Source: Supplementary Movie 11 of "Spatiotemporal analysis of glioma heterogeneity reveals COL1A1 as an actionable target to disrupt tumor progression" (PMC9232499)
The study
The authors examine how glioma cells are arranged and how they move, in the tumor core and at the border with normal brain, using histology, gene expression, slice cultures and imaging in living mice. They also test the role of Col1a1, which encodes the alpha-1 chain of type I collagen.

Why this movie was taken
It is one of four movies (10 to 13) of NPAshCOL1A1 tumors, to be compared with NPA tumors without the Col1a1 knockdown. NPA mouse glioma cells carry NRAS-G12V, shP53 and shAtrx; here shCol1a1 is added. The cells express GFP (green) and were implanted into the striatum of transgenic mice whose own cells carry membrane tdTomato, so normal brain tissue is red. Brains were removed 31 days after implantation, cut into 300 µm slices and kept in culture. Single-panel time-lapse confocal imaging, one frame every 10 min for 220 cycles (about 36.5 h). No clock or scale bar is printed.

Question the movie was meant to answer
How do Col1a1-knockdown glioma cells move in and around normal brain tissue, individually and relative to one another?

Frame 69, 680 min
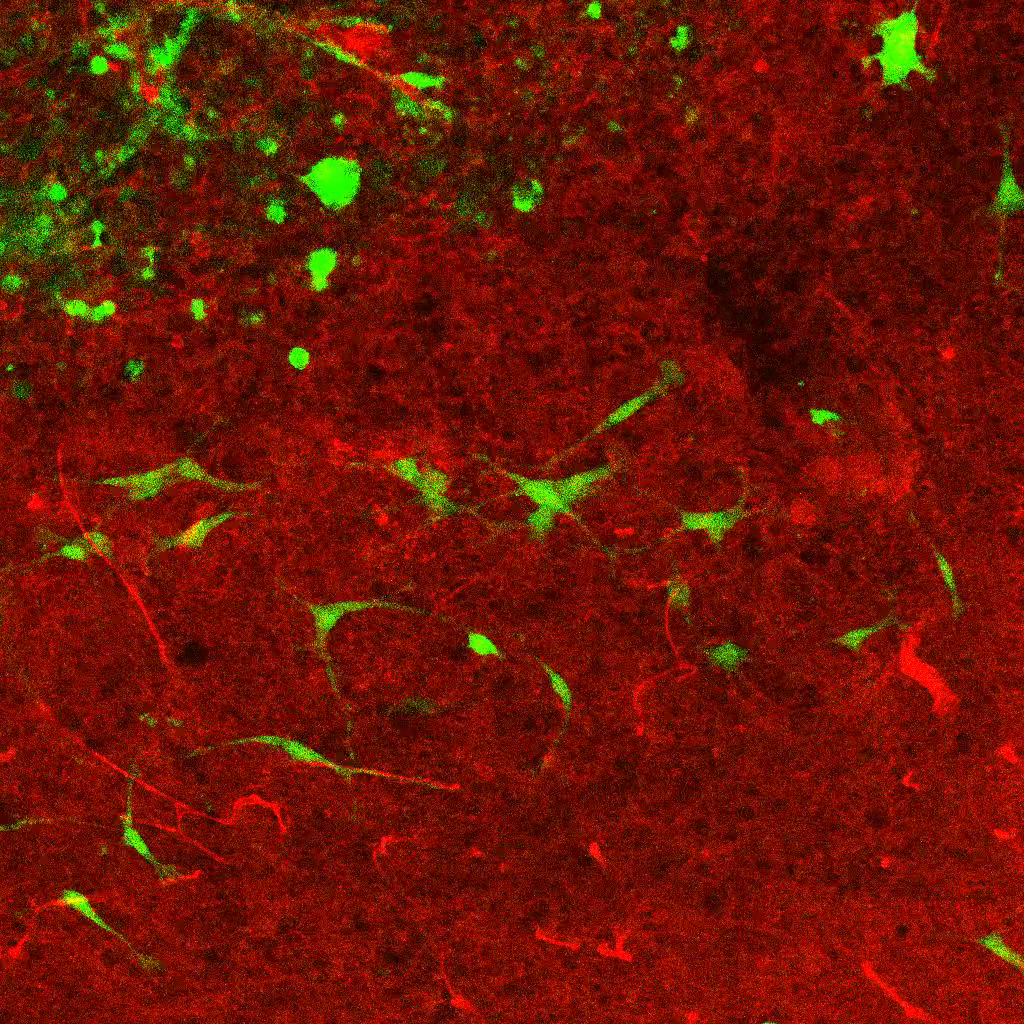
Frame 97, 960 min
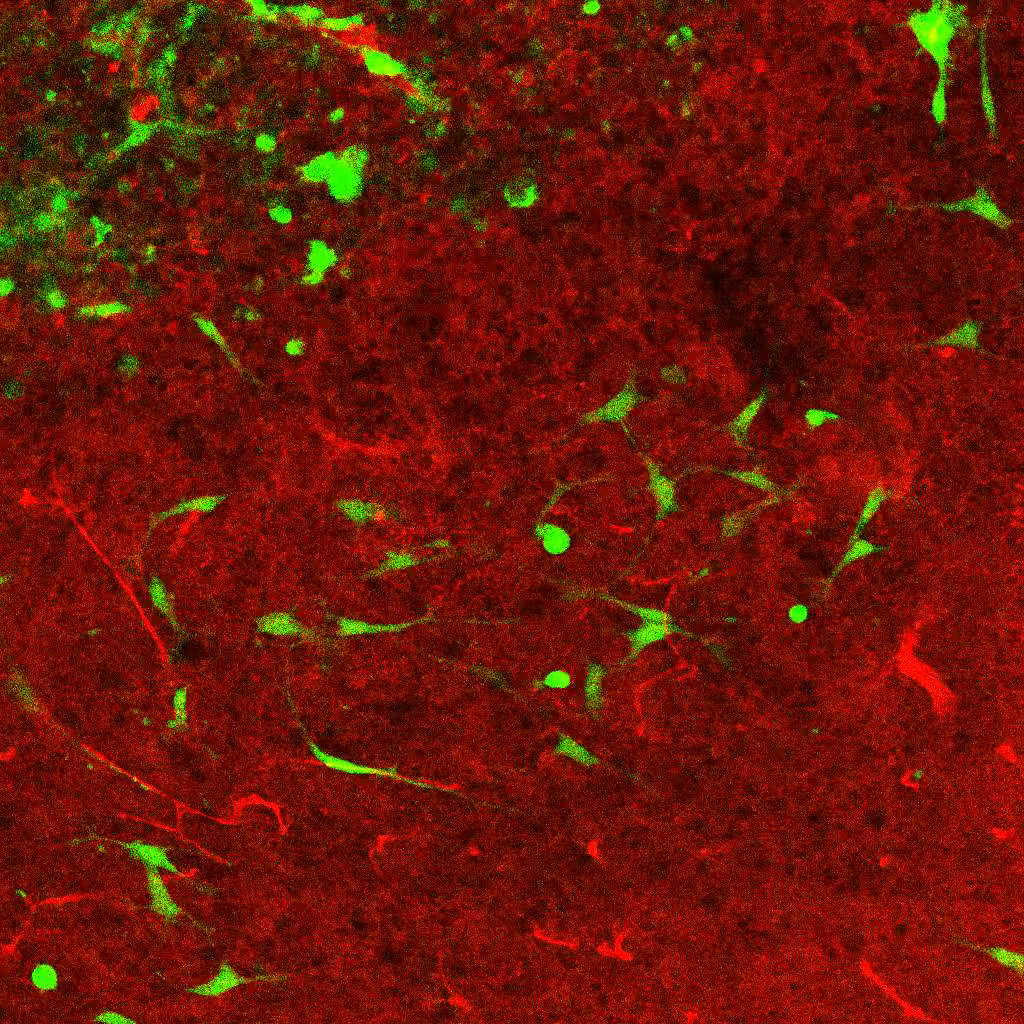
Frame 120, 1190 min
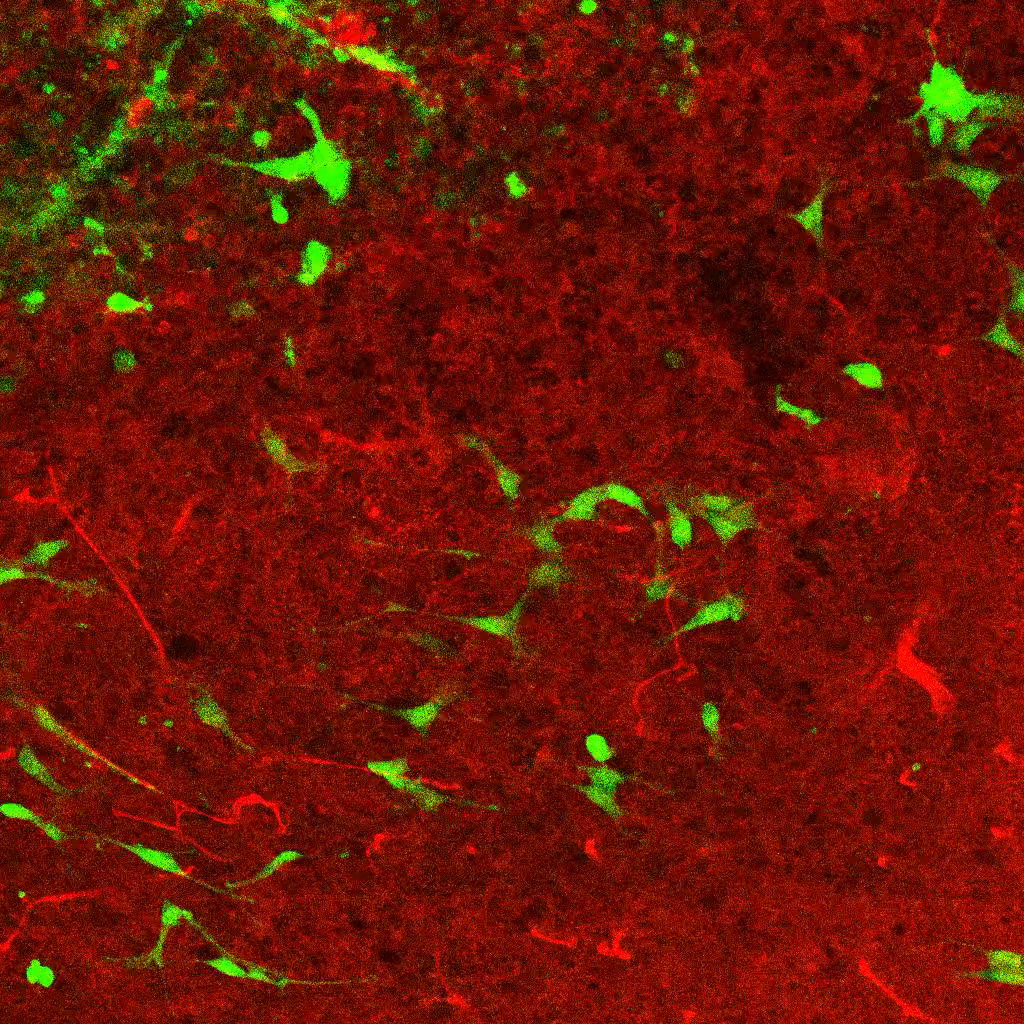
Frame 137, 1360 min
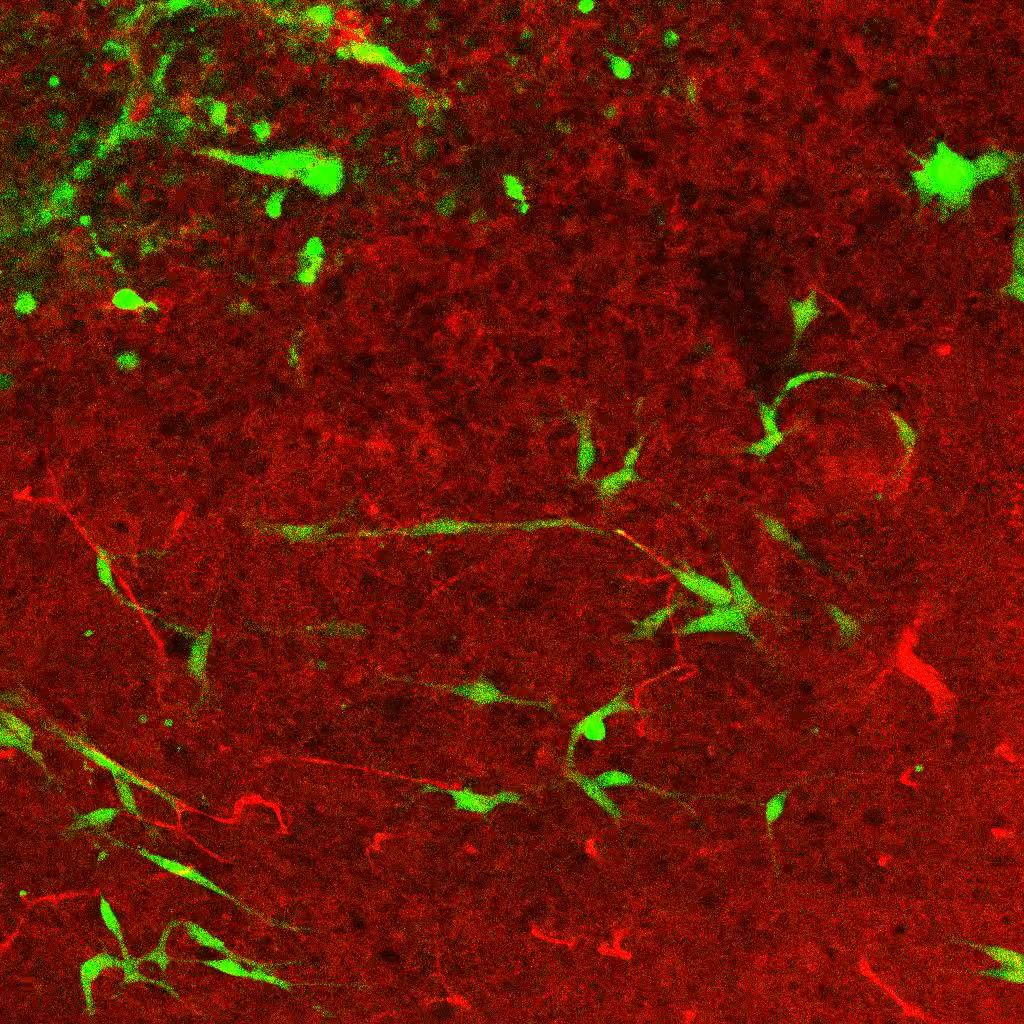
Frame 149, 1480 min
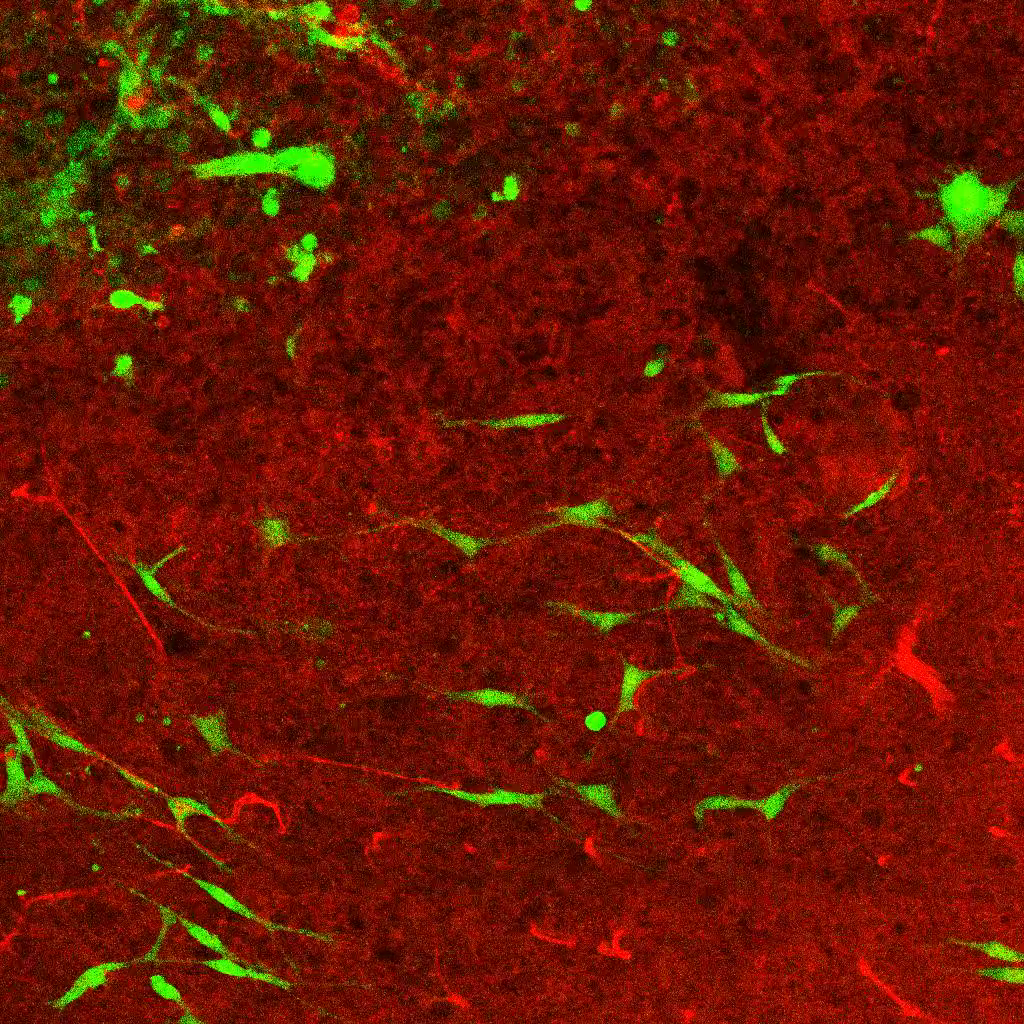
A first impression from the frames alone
A round glioma cell turns hollow, deflates, and leaves a thin, partly tdTomato-positive strand in its place. Seen: the cell is a solid bright sphere until about 680 min and a ring with a dark centre from about 750 to 930 min. It is smaller and solid at 960 min and a dim sliver by 1060 min. From about 1610 to 2190 min a thin strand with mixed GFP and tdTomato signal lies at that spot. The earlier notes do not describe this. Inference: this may be vacuolating death followed by uptake into a host phagocyte, whose membrane would carry tdTomato. Activated RAS can drive vacuole-based, non-apoptotic death (methuosis) in glioblastoma cells in culture, and these cells carry NRAS-G12V. A large nucleus excluding GFP, a blood vessel or drift in depth could also give parts of the sequence.

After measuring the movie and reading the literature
Hollow glioma cells shrink suddenly; one stays active
In living brain slices, three rounded mouse glioma cells with a large pale compartment lost it and shrank by about a third to a half within one 10-minute frame; one of the three clearly went on extending processes, one persisted, and one faded.

What cannot be settled comes first. The movie is a single plane, with no fluid tracer, death marker or z-stack, so the nature of the compartment is inferred. GFP in the plane also falls by 26-36% at each collapse, which a simple empty vacuole would not predict; saturation or depth may explain it, but I could not separate them.

The first reader saw a round glioma cell turn hollow, deflate and be replaced by a red-green strand, and suggested vacuolating death followed by uptake into a host cell. The hollow stage and the deflation are real. The cell swells from about 300 to 390 px, and an off-centre hole, dark in both colours, appears at about frames 82-94. Within one 10-minute step (frames 94 to 95) the hole vanishes and the area drops by about a third. The brain texture does not change at that step, so this is not refocusing of the field or a splice.

Two further cells do the same. One in this movie goes from 792 to 447 px between frames 115 and 116. One in the Movie 10 file goes from 1131 to 561 px between frames 70 and 71. A strict test, tuned after seeing the cells, found only the two cells in 8,297 windows of the main movie and no sudden gains. In Movie 10 the test also gave one or two gains, so there the case rests on the one large event.

The outcomes differ. One of three cells extends and withdraws processes for over 16 h. One of three keeps its GFP and persists. The focal cell fades, by death or by leaving the plane. So collapse is not always lethal, but survival is clear in one cell only.

The strand part fails. The tissue in view changes continuously, a faint red line was already beside the cell, and the green remnant is lost to tracking before the late piece appears. No red rim marks uptake.

Best reading: a giant vacuole is lost in one step. A cell-in-cell or neighbouring dying cell remains possible for the two larger cells. The nearest paper I opened describes a survivable giant vacuole in detached cells that breaks up gradually; methuosis in glioblastoma ends in rupture (abstracts). The source paper does not report the event in the passages, legends, Fig. 8 or Fig. S31 that I saw; Figs S30 and S32 were not viewed. Three cells, one genotype and an underpowered control (0 of 1,387 windows) allow no link to Col1a1.

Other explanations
1. Methuosis-type death: for, RAS-driven cells, a large compartment, GFP loss at the step and fading of the focal cell; against, 1 of 3 is active and 1 of 3 persists afterwards. About 15% for all three; about 45% that the focal cell died by some route.
2. Uptake by a tdTomato-positive phagocyte: 5-10%. No red rim at collapse; red returns from about 65 to background, about 110, and dim GFP cells elsewhere also read near background.
3. Leaving the focal plane: about 10% for the collapse (texture unchanged, but a single cell can move in depth by itself), about 50% for the late fading, and the likeliest source of the strand.
4. Cell-in-cell, or a dying/ghost cell next to a compact bright cell, with the dim part lysing or being lost: about 15%. It fits the dim green content and the GFP drop in cells 2 and 3; not excluded.
5. Nucleus excluding GFP: under 5%; it would not vanish in a frame with a third to a half of the cell area.
6. Mitosis: under 5%; no daughter pair follows.

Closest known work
Nearest, opened (passages): PMC11542918, giant unilocular vacuole. Same: one large vacuole in rounded, detached cells; survivable and reversible. Differs: LatB-treated MCF-10A cells in culture, vacuole breaks up gradually after reattachment. Left as new: a one-step loss, in glioma cells in brain tissue, followed by activity in 1 of 3 cells.
Abstract openings only: PMC3118192 and PMC6335761, drug-induced methuosis in glioblastoma; same vacuole filling, differs in ending in rupture and death. PMC6023832, pancreatic acinar cells whose giant endocytic vacuoles rupture or are exocytosed; same type of abrupt loss as a mechanism, different cell. A search for glioma vacuole dynamics in slices gave no match; three searches are not an exhaustive check.

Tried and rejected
Loose area-drop test: 10 falls and 13 rises in the main movie, and in Movies 12 and 7 falls matched rises (64/70, 70/67), so it shows nothing by itself. Hole detectors: the first printed nothing; the second missed the focal cell and stopped before the other movies. Strict plateau test clean in the main movie (2 falls, 0 rises) but not in Movie 10 (2 falls, 1-2 rises); it was tuned after the cells had been seen. Ridge filter for the strand was dominated by brain texture. GFP conservation across the step: came out against a simple empty vacuole, within the limits of saturation.

